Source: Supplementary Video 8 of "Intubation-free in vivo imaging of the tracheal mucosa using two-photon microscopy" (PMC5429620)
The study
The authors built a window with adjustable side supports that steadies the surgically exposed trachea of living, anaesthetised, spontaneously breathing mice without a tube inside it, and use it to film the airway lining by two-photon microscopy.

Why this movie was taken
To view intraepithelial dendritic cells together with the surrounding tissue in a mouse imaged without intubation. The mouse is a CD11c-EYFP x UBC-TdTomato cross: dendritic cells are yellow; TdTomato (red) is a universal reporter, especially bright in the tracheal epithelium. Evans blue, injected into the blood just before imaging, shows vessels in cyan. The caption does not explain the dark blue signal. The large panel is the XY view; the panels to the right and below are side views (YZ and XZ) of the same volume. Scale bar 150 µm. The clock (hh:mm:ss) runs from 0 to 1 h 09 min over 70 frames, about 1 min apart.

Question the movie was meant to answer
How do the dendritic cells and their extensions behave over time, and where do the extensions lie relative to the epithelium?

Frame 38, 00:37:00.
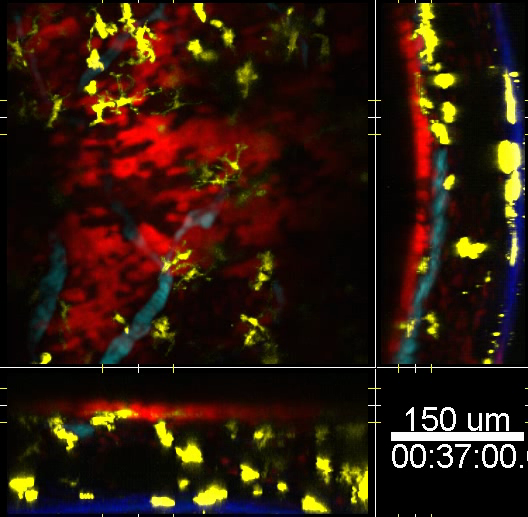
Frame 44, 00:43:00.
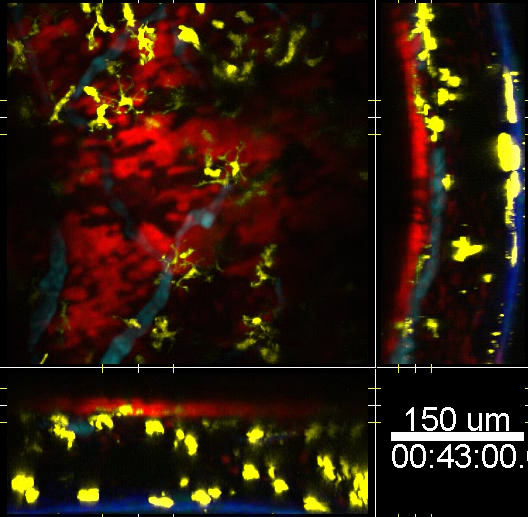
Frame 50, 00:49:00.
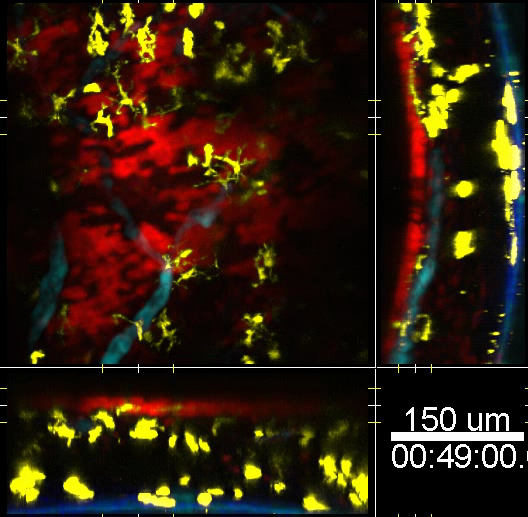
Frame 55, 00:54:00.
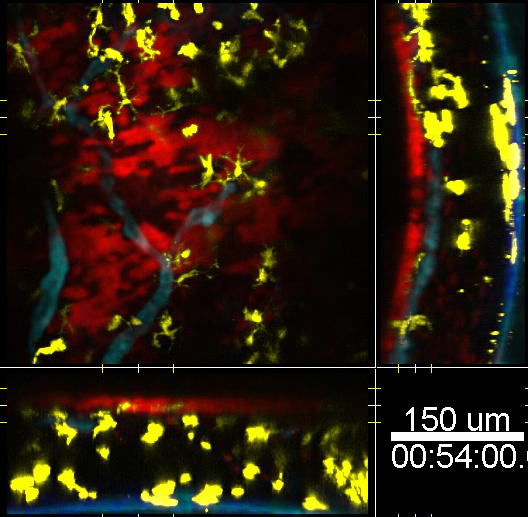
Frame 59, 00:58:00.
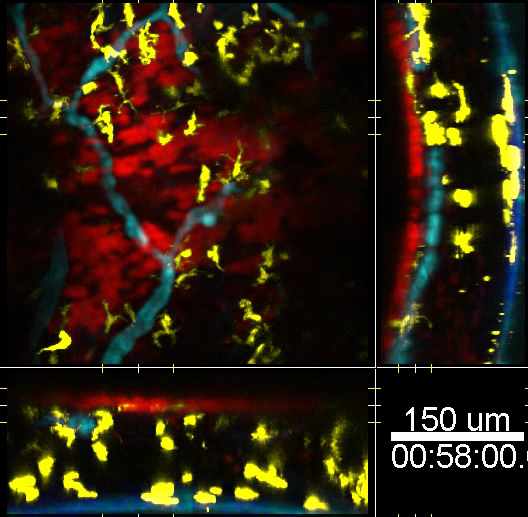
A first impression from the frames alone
A small EYFP body appears twice at the same perivascular spot, each time as a crawling EYFP cell leaves it. Seen: the first crawler touches the vessel's outer face at about 26-28 min and moves on. A dot is left near that spot at about 29-31 min, becomes a small compact body by 35-43 min and nearly vanishes by 45-47 min. A rounded crawler then dwells just deeper to the same place from 48 min, with a small tip toward the vessel at 54-55 min. As it crawls away at 58-61 min, a small body is again present on the vessel and stays to the end. The notes do not describe this. Inference: the site may be a perivascular niche, such as a resident perivascular cell or process that passing cells visit, or crawlers may leave tethered cytoplasm behind. Growth of the first dot argues against a simple shed fragment. An off-slice cell dipping in and out of the summed slab could look the same.

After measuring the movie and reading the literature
"Reappearing" vessel spot is a slice-edge effect
A small yellow body seems to appear twice on an airway blood vessel as cells crawl away, but a second view of the same recording shows bright cell material there all along, moving in and out of the displayed slice.

The first reader saw a small EYFP body on the outer face of a subepithelial vessel, appearing twice in the YZ view, each time as a crawling EYFP cell moved off, and suggested a niche or cytoplasm left behind.

What cannot be tested comes first. Only projections exist, so the body's exact x position, true connections and cell type are unknown, and this is one site in one recording.

The body is there: a dot in frames 31-32, nothing in 33-35, a body of 65-149 px in 36-44, a fading speck to 58, and 49-137 px to the end. It keeps its place on the drifting vessel. From frame 36 it dims and re-brightens; the first dot lies 8 px away and is not visibly the same object.

The side view sums x 102-173, about 70 µm, and the Methods mention 'extended section' views. Neighbours in the panel need not touch.

Video 9 is the same recording with its side view summed over x 75-146, and it registers at zero lag (r 0.82). There, EYFP occupies the vessel area in 47 of 47 frames 24-70. At frames 33-35, when Video 8 shows none, the later body's footprint is 70-100% filled. In 32 of 32 frames where the body is measurable, at least 90% of it lies on Video 9 EYFP, against 10% on average for shifted masks. In frames 46-53 Video 9 holds about 3-15 times more EYFP in the same rows, so most of it is outside the Video 8 slab.

Crawler 1 hardly overlaps the Video 9 slab in frames 30-35 (0-0.15), so it was mostly beyond x 146, whereas the vessel enters near x 102-110. At the moment of apparent contact (26-29) its position is undecided because resident EYFP overlies it. Crawler 2 shows no overlap at frames 50 and 58, but 0.29-0.90 between, so contact is not excluded.

Some measurements narrow my reading. In frames 60-70 the body lies mostly inside both slabs. It joins the larger silhouette in 30 of 32 frames at the standard threshold but only 14 of 28 at the strictest, and late Video 9 frames show a compact body under a separate-looking lobe. It may be one lobed cell or two touching cells.

I conclude that resident EYFP+ material crossing the slab edge explains the two appearances (about 92%); one cell rather than two is about 65%. Why it moves is inferred. The paper does not discuss it. Perivascular dendritic cells are documented in tumours; nothing of substance is new here.

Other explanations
1. Tethered cytoplasm or fragment left by crawlers, about 2%. For: order of events in YZ. Against: EYFP already occupies the area in 47 of 47 Video 9 frames, including before the first departure. Crawler 1 in frames 30-35 has overlap 0.09, 0.15, 0.08, 0.00, 0.00, 0.03 with Video 9, so lies mostly at x > 146. Measurements that go the other way: its overlap is 1.00, 0.78, 0.81 and 0.49 in frames 26-29, where resident EYFP overlies it, so its x is undecided at exactly the moment of apparent contact.
2. Niche visited by passing cells, about 5%. For: two projected approaches; crawler 2's overlap is 0.29-0.90 in frames 51-57, so contact is possible. Against: overlap 0.00 at frames 50 and 58, and greater depth. n = 2 crawlers; other vessel positions were not mapped.
3. Two touching resident EYFP+ cells, one small and compact, about 30% (within the slab explanation). For: checks, late frames. It still removes the 'left behind' reading.
4. Resident perivascular macrophage, dendritic cell or other type: untested, no marker.
5. Noise, saturation or registration error: rejected; matching holds over thresholds and the null is 0.10. Saturated display does limit the connectivity test.

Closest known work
Nearest: PMC5429620 (opened), the same recording; Video 9 shows the resident EYFP but the text does not discuss it. Nothing of substance is left as new.
PMC3458805 (opened, passages): CD11c-EYFP airway dendritic cell motility in lung slices; same reporter, no vessel-deposit claim in the passages read.
PMC12882814 (opened, passages): CCR7+ dendritic cells persist around tumour vessels; a demonstrated perivascular niche, in another tissue and with cell identification.
PMC4366375 (abstract only): mast cells and dendritic cells in mouse trachea migrate little; mast cells put protrusions into vessels.
PMC10431918, PMC13694715 (abstracts only): uropod detachment of leukocytes leaving vessels; not seen here.

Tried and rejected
- My first wording, 'the clipped edge of one larger cell': narrowed after checks, since the late body is mostly inside both slabs and often separates at high threshold.
- Locating the body in the XY or XZ panels: it lies outside their slabs.
- Drift as the sole cause: depth drift 8-10 px but the place on the vessel is kept.
- Chance overlap: null 0.10 vs 0.97.
- Registration error: zero-lag peak, z offset SD 0.15 px.
- Video 4 as replicate: no vessel label.

